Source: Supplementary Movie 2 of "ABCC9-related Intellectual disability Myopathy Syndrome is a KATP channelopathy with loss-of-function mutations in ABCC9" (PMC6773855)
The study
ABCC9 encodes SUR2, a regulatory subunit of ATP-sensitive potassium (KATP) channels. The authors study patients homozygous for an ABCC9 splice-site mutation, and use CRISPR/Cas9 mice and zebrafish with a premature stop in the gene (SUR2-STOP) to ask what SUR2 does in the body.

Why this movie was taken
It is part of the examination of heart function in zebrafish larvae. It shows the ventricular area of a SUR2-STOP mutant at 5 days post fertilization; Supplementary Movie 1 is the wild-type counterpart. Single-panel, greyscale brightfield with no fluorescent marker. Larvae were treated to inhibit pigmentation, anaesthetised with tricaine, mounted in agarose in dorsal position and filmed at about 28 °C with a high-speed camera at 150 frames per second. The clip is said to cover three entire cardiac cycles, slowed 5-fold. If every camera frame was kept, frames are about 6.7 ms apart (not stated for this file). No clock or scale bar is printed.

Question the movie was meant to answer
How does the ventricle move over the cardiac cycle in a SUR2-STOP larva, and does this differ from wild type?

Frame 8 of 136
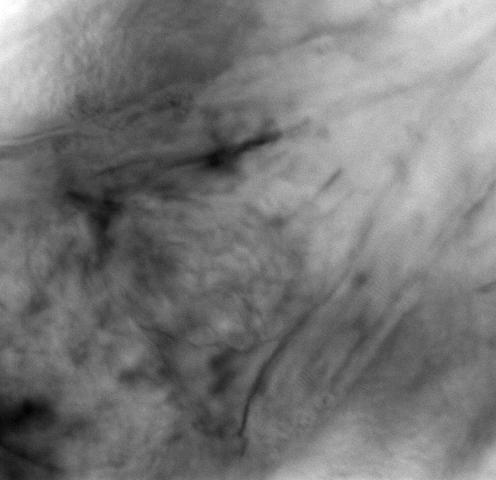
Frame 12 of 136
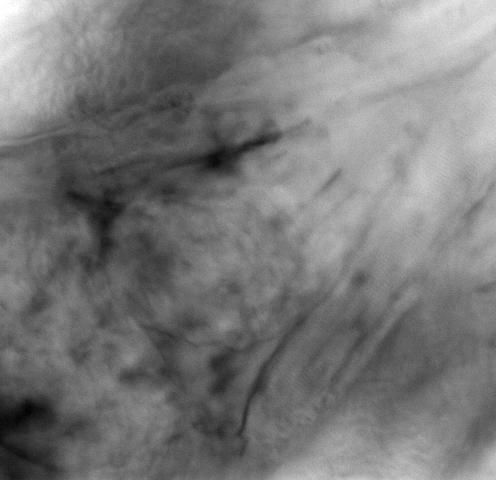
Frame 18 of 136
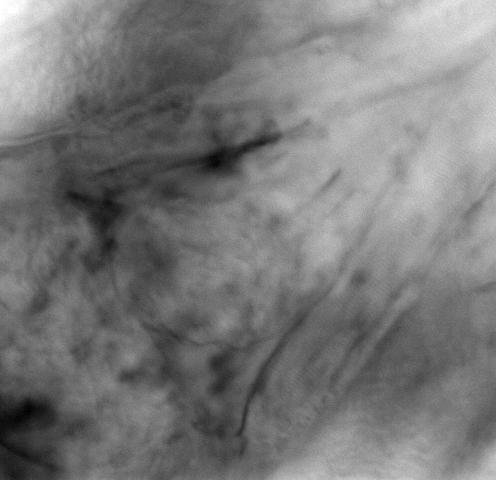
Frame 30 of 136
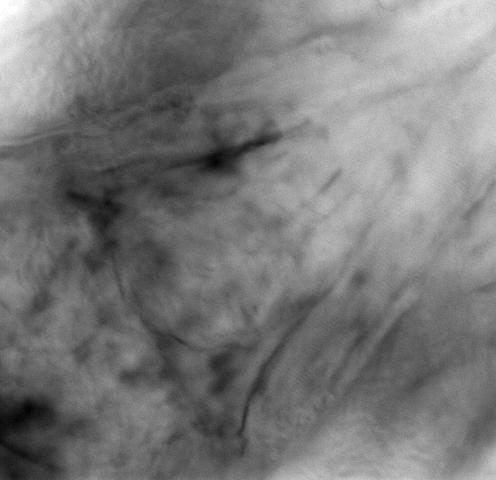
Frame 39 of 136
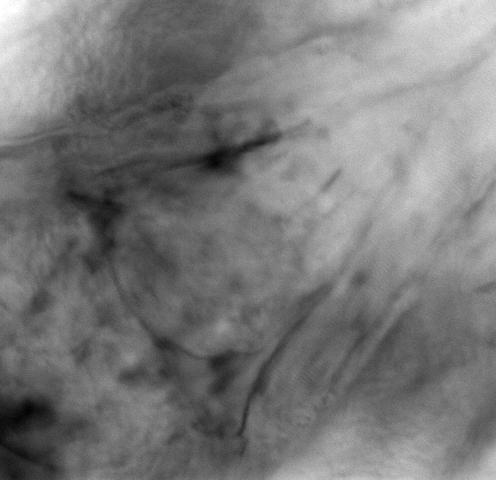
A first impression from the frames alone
The side wall bulges outward while the lower wall is already contracting, in all three beats. The lower border kinks and draws in first (about frames 8, 53 and 97-99). At the same moments the side wall is at its farthest out and blurred, and it moves inward only afterwards, finishing about 80 ms later if every camera frame was kept. One part of the myocardium therefore seems to shorten by stretching another part, which wastes work and could contribute to the reduced contractility. Zebrafish ventricles normally activate in a regional order, so some delay is expected. What deserves a second look is the size of the outward bulge and whether it is greater than in siblings. Causes could include delayed activation, a weak wall segment, uneven load, or the heart turning in the plane.

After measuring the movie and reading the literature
Ventricle's side bulges just before blood leaves
In 3 of 3 beats of one mutant zebrafish larva, the left side of the ventricle swings outward while the lower wall is already moving in, and turns back just before blood appears to leave; the one wild-type larva also has early and late walls with a far smaller bulge, so a mutant defect is not shown.

What cannot be tested comes first: there is one larva per genotype, seen from different angles in one focal plane, with no measure of pressure, valves, electrical activity or 3D strain. Neither the cause nor a genotype effect can be decided here.

The movement is real. In 3 of 3 beats of this SUR2-STOP larva the lower ventricular wall is farthest out at frames 38, 83 and 128 and the side wall at 7, 52 and 97 (per-beat flow agrees). The lag is 13-14 of 45 frames. After the chamber's area has peaked, the side wall edge still moves out 4 pixels in each of the three beats, and its 30-degree sector 2.3-2.7 of 9 pixels in 5 of 5 tracking settings. Only 2 of 12 sectors do this; the rest already move in. In-plane turning is below one degree and explains 8% of the motion.

The first reader's account needs two corrections. The lower wall starts inward at frames 38-40, before the chamber is full at frame 45, so its early motion is reshaping during filling, not contraction. And the bulge ends 1.5 frames before the outflow tract darkens, in 3 of 3 beats. It belongs to the moment before blood leaves. I infer that early-moving myocardium displaces blood against a wall that has not yet tightened. The side segment does lengthen by 2-3% in 5 of 5 settings, but this is a projection near tracking error, so stretch is suggested and not shown.

The wild-type larva also has early and late walls. The spread between earliest and latest sectors is about 0.25 of a cycle by harmonic phase, against 0.29 in the mutant, and its latest wall also peaks before outflow in 3 of 3 beats. Regional order at this age is known from calcium mapping (PMC2430899), and unequal segment motion from 3D imaging (PMC8284633).

Some measurements go against calling this normal. The bulge is about 27% of the sector's excursion in the mutant and 1-3% in wild type. The half-inward lag is 13 frames in the mutant and 2 between the wild-type walls compared. Projected area has already fallen by 21-24% of the stroke at the bulge's peak, so a purely pre-ejection event is not proven.

Wasted work as a cause of low contractility is not supported: the side wall later contracts through its full range. The paper gives only whole-ventricle measures. The next step is to measure this bulge against outflow onset in the authors' 20 larvae per genotype, imaged for about 30 cycles each.

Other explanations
1. Sequential filling and atrial kick (about 15% as main cause; contributes in any case). Lower wall fills at frames 28-38, side and top at 38-45, and the lower wall recedes while the chamber still fills. Explains the lag before frame 45; does not explain the bulge after area maximum.
2. Abnormal dyssynchrony or a weak segment from SUR2 loss (about 10%). For: larger relative bulge; longer half-inward lag; side lengthening in 5 of 5 settings. Against: similar harmonic timing spread in wild type; the side wall later moves inward through its whole 9-12 px range; wild type has the larger systolic outward/inward path ratio (0.21 v 0.07), though largely late-systolic motion beside the filling atrium. n = 1 larva per genotype, different views: cannot be tested here.
3. Out-of-plane motion or refocus (about 10%). The wall edge loses contrast as it peaks, so another optical section of a curved wall may be seen. Edge and flow tracking agree, but one plane cannot exclude it.
4. External push or uneven outside load (about 5%). Tissue just left of the wall also moves outward about 1 px, so it follows rather than blocks the wall; no test separates push from pull.
5. Rigid in-plane turning: rejected. Frame duplication: rejected.

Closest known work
Nearest: PMC2430899 (opened). Calcium mapping of contraction-arrested wild-type hearts; at 100 hpf activation runs outer curvature to base/inner curvature and ends at the outflow tract; also mutants with uncoordinated ventricles. Same: regional order at nearly this age. Differs: electrical/calcium, no wall motion, no SUR2. 
PMC8284633 (opened): segmental 3D wall velocity with blood flow at 3 dpf; systole stronger near apex, relaxation near atrium. Same: wild-type segments move unequally. Differs: no outward bulge in passages read.
PMC10283270 (opened): cell tracking at 3 and 7 dpf, regional variation; no mutant or delay test in passages read.
PMC5517639 and PMC10716988 (abstracts only): human pre-ejection septal motion and rebound stretch; analogues.
Left as new: a small, local outward motion of one wall just before outflow, in one SUR2-STOP larva (3 beats). No paper on regional timing in abcc9/SUR2 fish was found.

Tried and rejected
My first draft said the mutant lag was about twice the wild-type lag. That held for a chosen pair of walls; scanning all 12 sectors gives 0.29 v 0.25 of a cycle by harmonic phase, so the statement was withdrawn. Edge tracking at 195 and 270 deg and at many wild-type angles jumped edges or locked to static tissue; not used. At 180 deg the edge finder jumped at frame 7 and late in two beats; 188 deg is cited instead. Per-beat 'out' values that fall on the first tracked frame were not used. A mirrored alignment of the hearts was considered and dropped on the intensity maps. One script failed on an index error and was rerun as a check.

